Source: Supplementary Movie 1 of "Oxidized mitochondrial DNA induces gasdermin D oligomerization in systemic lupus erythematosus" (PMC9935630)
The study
The authors study how neutrophils die and release DNA in systemic lupus erythematosus, using patient samples, cultured neutrophils and lupus-model mice. One part uses two-photon microscopy of the exposed kidney in living, anaesthetised mice, looking at glomeruli and tubulointerstitial tissue.

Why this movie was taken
It is the control, a wild-type mouse without lupus (the figure's control group received saline), for comparison with mice given pristane to induce lupus. Texas Red-dextran (70 kD) marks the blood vessels and AF488-anti-Ly6G marks neutrophils; both were injected intravenously 10 minutes before imaging. The colours are not stated for the movie, but magenta is probably the dextran and green the AF488 channel. Not everything green need be a neutrophil. Single panel. The methods give z-stacks of about 20 µm every 30 s for most experiments; the interval here is not stated. The yellow clock runs from 00:00 to 01:58, with units not given. Scale bar 50 µm.

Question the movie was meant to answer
Where are neutrophils in the control kidney, and how, if at all, do they move over time?

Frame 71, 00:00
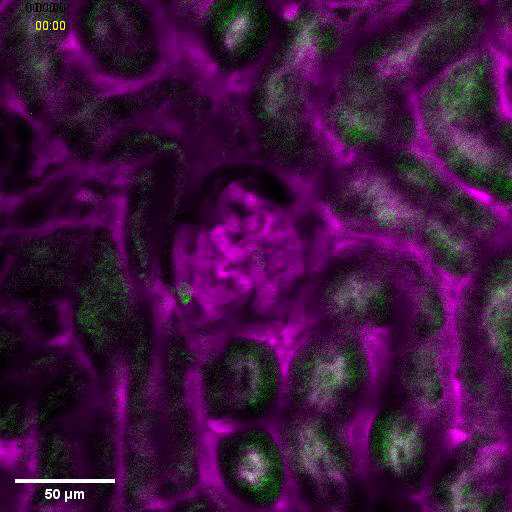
This is the cortex of a living wild-type kidney, where blood passes through the glomerulus, a tuft of capillaries that filters plasma into Bowman's space, and then through peritubular capillaries that take back what the tubules reabsorb. Both beds are perfused: dextran fills the looping capillaries of the central tuft, about 65 µm across, and the channels between tubules. The filtration barrier appears largely intact, since the crescent of Bowman's space capping the tuft is dark, as expected if most 70 kD dextran stays in plasma.

The experiment asks where neutrophils sit without lupus and whether they stay, crawl or wash past. In other intravital work, neutrophils pause and crawl in glomerular capillaries even in uninflamed mice, so finding one here would not itself mean disease. The best candidate is a single compact Ly6G-channel spot, roughly 7–10 µm, at the tuft's edge; its size and isolation suit a neutrophil, but one frame cannot show whether it is adherent or inside a capillary.

The broad, grainy signal filling the tubule epithelium is probably autofluorescence from mitochondria and lysosomes, with some leaked dextran possibly adding to the paler centres. I see no neutrophil clusters, so the tissue looks quiet at the start.

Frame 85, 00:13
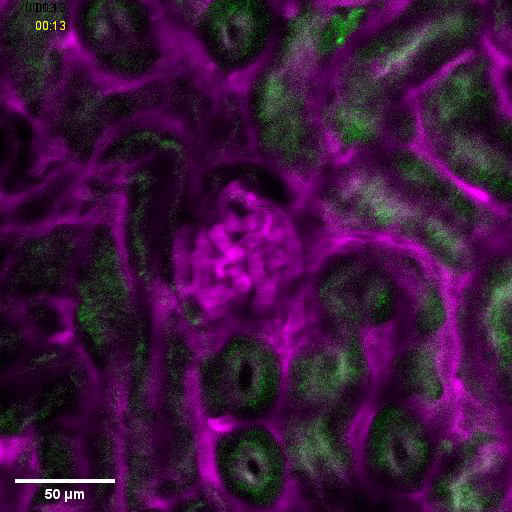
Neutrophils in this healthy kidney appear to be both moving and stopping. The Ly6G-channel spot at the tuft's edge holds its place until 00:05, is roughly 10 µm farther along the edge by 00:07, then stays there, dimmer. That pause, short move and pause suits a neutrophil crawling or briefly released within a capillary, and weighs against fixed autofluorescence.

Between tubules above the tuft, small specks at 00:03 and 00:04 are followed at 00:07 by a rounded Ly6G-channel cell about 10 µm across, which holds still. A second, elongated body enters the same space at 00:08, advances and meets the first by 00:11–00:12, so together they form an irregular streak nearly 30 µm long. These are probably two neutrophils in one peritubular capillary, the later one catching up with an arrested one. Pale spots in the tuft (00:07) and a peritubular vessel (00:11–00:12) may be passing cells.

Tubules lose their pale centres one after another, in abrupt steps at about 00:02, 00:05, 00:07, 00:08 and 00:11, while the tuft's capillary pattern barely changes. That staggering fits tubules clearing or opening their lumens separately, or small local changes in depth, better than one shift of focus.

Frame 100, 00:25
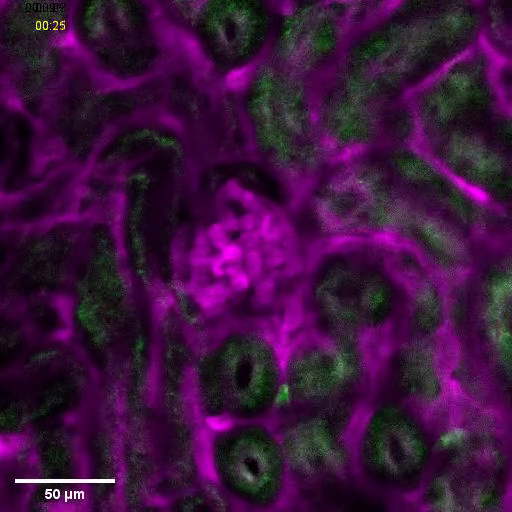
Neutrophils in this control kidney seem to stop only briefly and then leave, with no build-up. The paired Ly6G-channel streak between tubules above the tuft shrinks to a compact patch by 00:15 and a tiny spot by 00:17, and is gone by 00:19. This fits a short hold-up in a peritubular capillary that flow or crawling then cleared, although the tubules beside it darken at 00:13–00:14, so a local change in depth may have helped hide the cells.

Below the tuft, a new candidate neutrophil appears at 00:20 between two tubules, then brightens to about 10 µm long while shifting only slightly, as if slowing or adhering in a peritubular capillary. Near the far lower tubules, a paler spot present since 00:13 lengthens to about 13 µm; a crawling neutrophil or an autofluorescent interstitial cell could do this.

At the tuft's margin, a pale curved cell about 14 µm long lies in the same capillary at 00:20 and 00:21 and is gone by 00:22, so it was probably held for a moment rather than swept straight through. The dim signal at the tuft's edge stays put.

Filtrate may be moving too: a tubule near the paler spot fills with dextran signal at 00:20–00:22 and darkens by 00:24, and one beside the tuft brightens faintly at 00:23 before its lumen turns dark.

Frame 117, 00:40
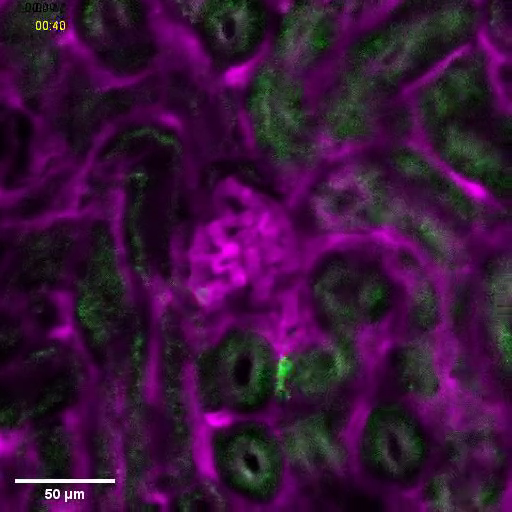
Two neutrophils now appear to be moving along vessels rather than being carried straight past. Below the tuft, the Ly6G-bright cell broadens and holds its place until about 00:35. It then reaches toward the glomerulus, becoming about 20 µm long by 00:40, with a bulky front and thin tail. A crawling neutrophil squeezing along a narrow peritubular capillary would look like this, although flow deforming a tethered cell could too.

A second cell emerges faintly at the tuft's margin at 00:30, close to where the pale cell paused at 00:20–00:21. It brightens by 00:34 and shifts about 18 µm along the edge before fading at 00:40. If clock units are minutes, about 2 µm/min suits crawling; seconds would mean a speed well above crawling, so a cell pushed along by flow. Dextran in the capillary segment just behind it rises by about a third from 00:31 to 00:36 and falls back by 00:37, as if the cell narrowed the capillary and red cells were briefly missing from the plasma there.

The older dim edge signal coexists with this cell and then fades, so its identity as a neutrophil is doubtful. The spot near the far lower tubules splits and brightens at about 00:32, then fades by 00:36, through departure or changed focus. No cluster forms.

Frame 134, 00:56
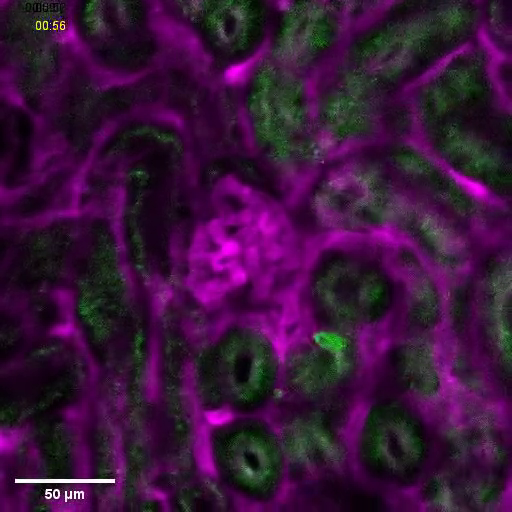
The neutrophil below the tuft is now travelling and steering through the peritubular capillary network. It leaves its holding site as a spindle about 20 µm long by 00:43, barely advances until 00:45, rounds up as it turns between tubules at 00:48, then stretches along the new direction by 00:53 and pauses again. This path of roughly 35 µm, with shape changes at the bend, suits adhesion-dependent crawling and weakens the idea of a stationary tethered cell stretched by flow, though flow may still help push it. Its approach toward the glomerulus was only passing, because it turns away alongside a tubule.

From 00:43 to 00:50 its signal is partly pale, probably Ly6G overlapping dextran, which fits a cell inside a vessel; the change in signal leaves some doubt that every view is the same cell.

A spot of about 4 µm stays where the cell had been and brightens briefly at 00:50. It could be shed membrane or the edge of another cell. The tuft-margin cell is gone by 00:43, and no cluster forms.

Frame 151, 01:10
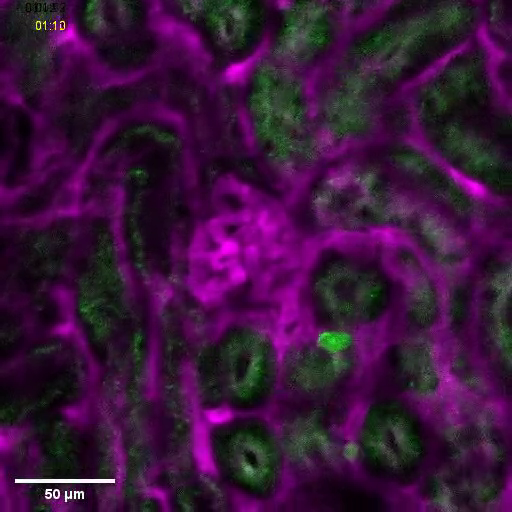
The neutrophil below the tuft has stopped again, in the narrow space where it had turned alongside a tubule. It shifts only about 2 µm over the whole interval, mostly by 01:03, while its tapered end draws in and the body becomes a fuller oval of about 16 by 11 µm. That suits a crawling cell that has pulled in its extension and is holding on to the peritubular capillary wall, though a slight change in focus could also fill out its outline. Holding still in a perfused bed argues for adhesion, but narrow-vessel trapping remains possible.

The small spot left at its earlier site flares to about 7 µm from 00:56 to 00:58, its second flare, then shrinks at 00:59 and is essentially gone by 01:00. Because it stayed in place from about 00:41 and flared twice, part of a second cell lodged there and dipping in and out of the plane fits better than a fragment swept through by flow, but shed membrane that later washed off is possible.

A round, pale object of about 7 µm appears faintly at 01:09 and clearly at 01:10 beside a lower tubule, perhaps a neutrophil arriving.

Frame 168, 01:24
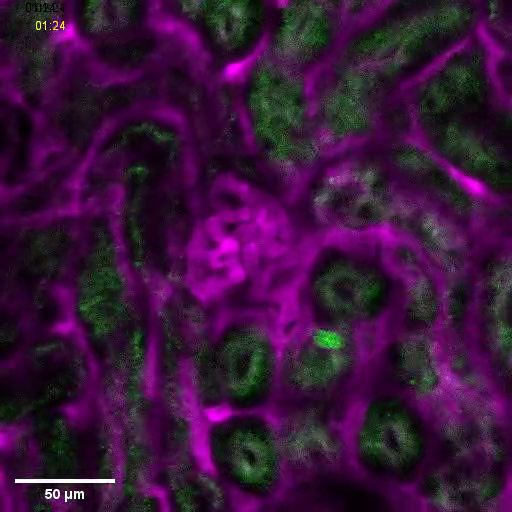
The neutrophil below the tuft is still holding on beside its tubule, but it is not inert. It stays in place through 01:15 and moves only a few micrometres overall, yet it draws into a rounder body about 12 µm across by 01:22, then flattens again into a 16 by 9 µm oval at 01:24. Reshaping with little travel suits an adherent, living cell probing the wall of a peritubular capillary, and makes a passive plug less likely, although tilting or a small focal change could alter its outline.

The round object beside the lower tubule now looks more like a briefly arrested neutrophil than one caught in passing: it brightens at 01:13, shifts about 3 µm by 01:15 and is gone by 01:17, probably released into flow or out of focus.

In the straight peritubular vessel lateral to the tuft, dextran brightens around 01:15–01:17 and then fades, perhaps from changing red-cell content or focus. No neutrophils gather, and none is clear in the tuft.

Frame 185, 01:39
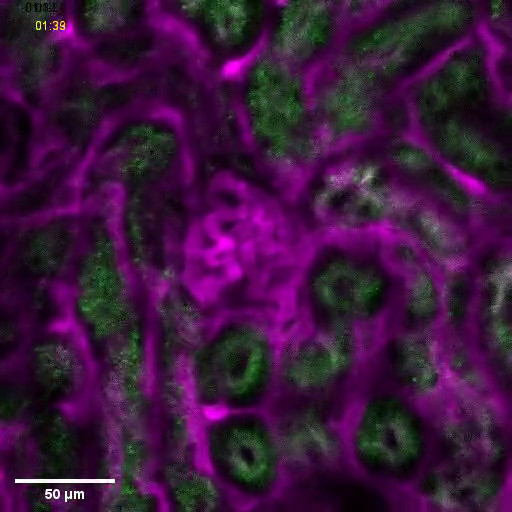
The neutrophil below the tuft ends its long hold and appears to crawl back toward the channel beside the glomerulus. At 01:25 a pale front already reaches out while the bright body still sits at its resting site; by 01:26–01:27 the bulk has shifted into that front, about 10 µm away, trailing a thin tail that brings its length to roughly 18 µm. It changes little by 01:30, dims at 01:31 and is gone by 01:32. Extending first and moving the body afterwards strengthens the case for active, adhesion-based crawling over trapping. The pale overlap with dextran suggests that it has entered plasma in a wider vessel, where flow could have torn it free, though a focal change could also hide it.

Dextran beside the cell's front brightens at 01:28–01:29, while the cell is still there, and again at 01:33–01:34 after it has gone, then fades by 01:39. Refilling of vacated space could explain only the second rise; brief dips in red-cell content could explain both.

Pale cells appear in the tuft at 01:28 (one frame) and at 01:32–01:33, with a trace at 01:34. They are probably other cells passing or pausing for a moment, because blood normally drains from tuft to peritubular capillaries, not the reverse. No clear neutrophil remains in view by 01:39.

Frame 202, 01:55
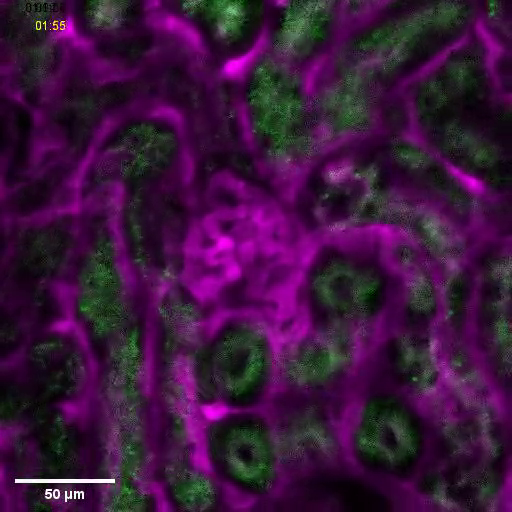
The control kidney is back to its quiet baseline: blood keeps filling the glomerulus and peritubular vessels, and no neutrophil is clearly arrested or crawling in this plane. No compact Ly6G-channel body persists in the tuft or between tubules from 01:39 to 01:55, and the cell that left the space below the tuft does not reappear. Its long stop therefore left no lasting neutrophil cluster here, which suits brief surveillance better than recruitment, although it could still be present just above or below the plane.

The tuft's dextran-filled loops keep nearly the same pattern, with no visible sign of lost perfusion or of dextran flooding Bowman's space. Fine bright grains in the tubule walls are too small and scattered to be whole neutrophils and are probably lysosomal autofluorescence. The curved tubule lateral to the tuft shows a darker centre around 01:44–01:50 and then partly fills in again, more likely a small focal shift than a change in filtrate.

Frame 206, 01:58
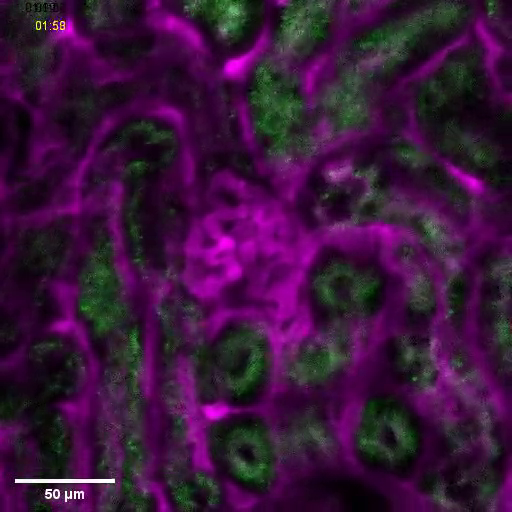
The control kidney ends as it began, perfused and without neutrophil build-up. No compact Ly6G-channel cell appears in the tuft or between tubules from 01:55 to 01:58, and the capillary loops stay filled with dextran in an almost unchanged pattern. The site below the tuft where a neutrophil held on for so long now shows no retained cell and no lasting loss of dextran filling, so that stop left no visible blockage.

The curved tubule lateral to the tuft again shows a darker centre, and the faint epithelium beside the tuft breaks up into patches. Both changes fit a slightly different optical plane better than altered filtration or injury.

Over the whole movie, the few candidate neutrophils mostly paused, crawled or passed singly, apart from one short-lived pair between tubules early on, and then left. This suits intravascular surveillance in healthy tissue, although cells just outside this plane would be missed and Ly6G alone does not reveal their activation state.

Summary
In this wild-type kidney, blood perfuses the glomerular tuft and then the peritubular capillaries, and a few neutrophils stop in or move through these beds without gathering. Dextran fills both beds from 00:00 to 01:58, with no obvious flooding of Bowman's space, whose dark crescent narrows as the plane slowly drifts. A Ly6G-channel spot at the tuft's edge held its place, shifted and dimmed by 00:13. Between tubules above the tuft, a cell that stopped at 00:07 was joined by a second by 00:12, and both were gone by 00:19. The clearest neutrophil appeared below the tuft at 00:20, crept between tubules from 00:40 to 00:53, rested and changed shape until 01:24, reached back toward the glomerulus from 01:25 and was lost by 01:32. Another cell shifted along the tuft margin at 00:30–00:40, with a brief rise of dextran in the capillary behind it. No cluster remained at the end. Pauses, shape changes and reversal suit adhesive crawling, the surveillance described in other healthy kidneys, though focus drifts and a single view cannot show where each cell came from or went.

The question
The movie answers this partly. Candidate neutrophils are sparse and lie mostly in narrow spaces between tubules, probably peritubular capillaries, with one or two at the tuft margin (00:00, 00:30–00:40) and brief possible passers-by within the tuft (00:07, 00:20–00:21, 01:28, 01:32–01:33). They pause, move, mostly singly, and disappear. The best evidence is the cell below the tuft: arrival (00:20–00:25), travel (00:40–00:53), long hold (00:56–01:24) and departure (01:25–01:32). Frames at 01:39 and 01:58 show no retained cell. In the paper's pristane movie, by contrast, several Ly6G-positive cells sit in one tuft together throughout. In other uninflamed mice about 10 neutrophils an hour adhere in a glomerulus, for about 3.5 minutes each (PMC10909409). Speeds and dwell times here stay uncertain because the clock has no units: minutes would fit crawling, seconds would mean movement too fast for it. Departure cannot be separated from loss of focus, and one field cannot give a typical frequency.

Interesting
1. The longest-held neutrophil stopped beside tubules, not in the tuft, and then reversed. Peritubular endothelium may offer its own adhesive sites, or local flow may have changed. I am fairly confident of the reversal but not of the cause. Timed z-stacks with an endothelial label, red-cell tracking and integrin blockade would test it.

2. Some cells look pale, with Ly6G and dextran signals overlapping (00:43–00:50, 01:10). This could be surrounding plasma, dextran uptake or an autofluorescent cell that is not a neutrophil. My confidence is low. Spectral imaging, an isotype control and a neutrophil reporter mouse would separate these.

3. Tubules with pale centres darken one by one, in abrupt steps between about 00:02 and 00:24, while the tuft's pattern changes little until about 00:21. One tubule first fills with dextran signal (00:20–00:22). The staggering argues against a single field-wide focal shift; luminal contents may have cleared, or lumens opened, tubule by tubule, though small local depth changes remain possible. I am confident of the staggering, but only weakly of a change in flow. Z-stacks with a small, freely filtered dextran and blood-pressure recording would decide.

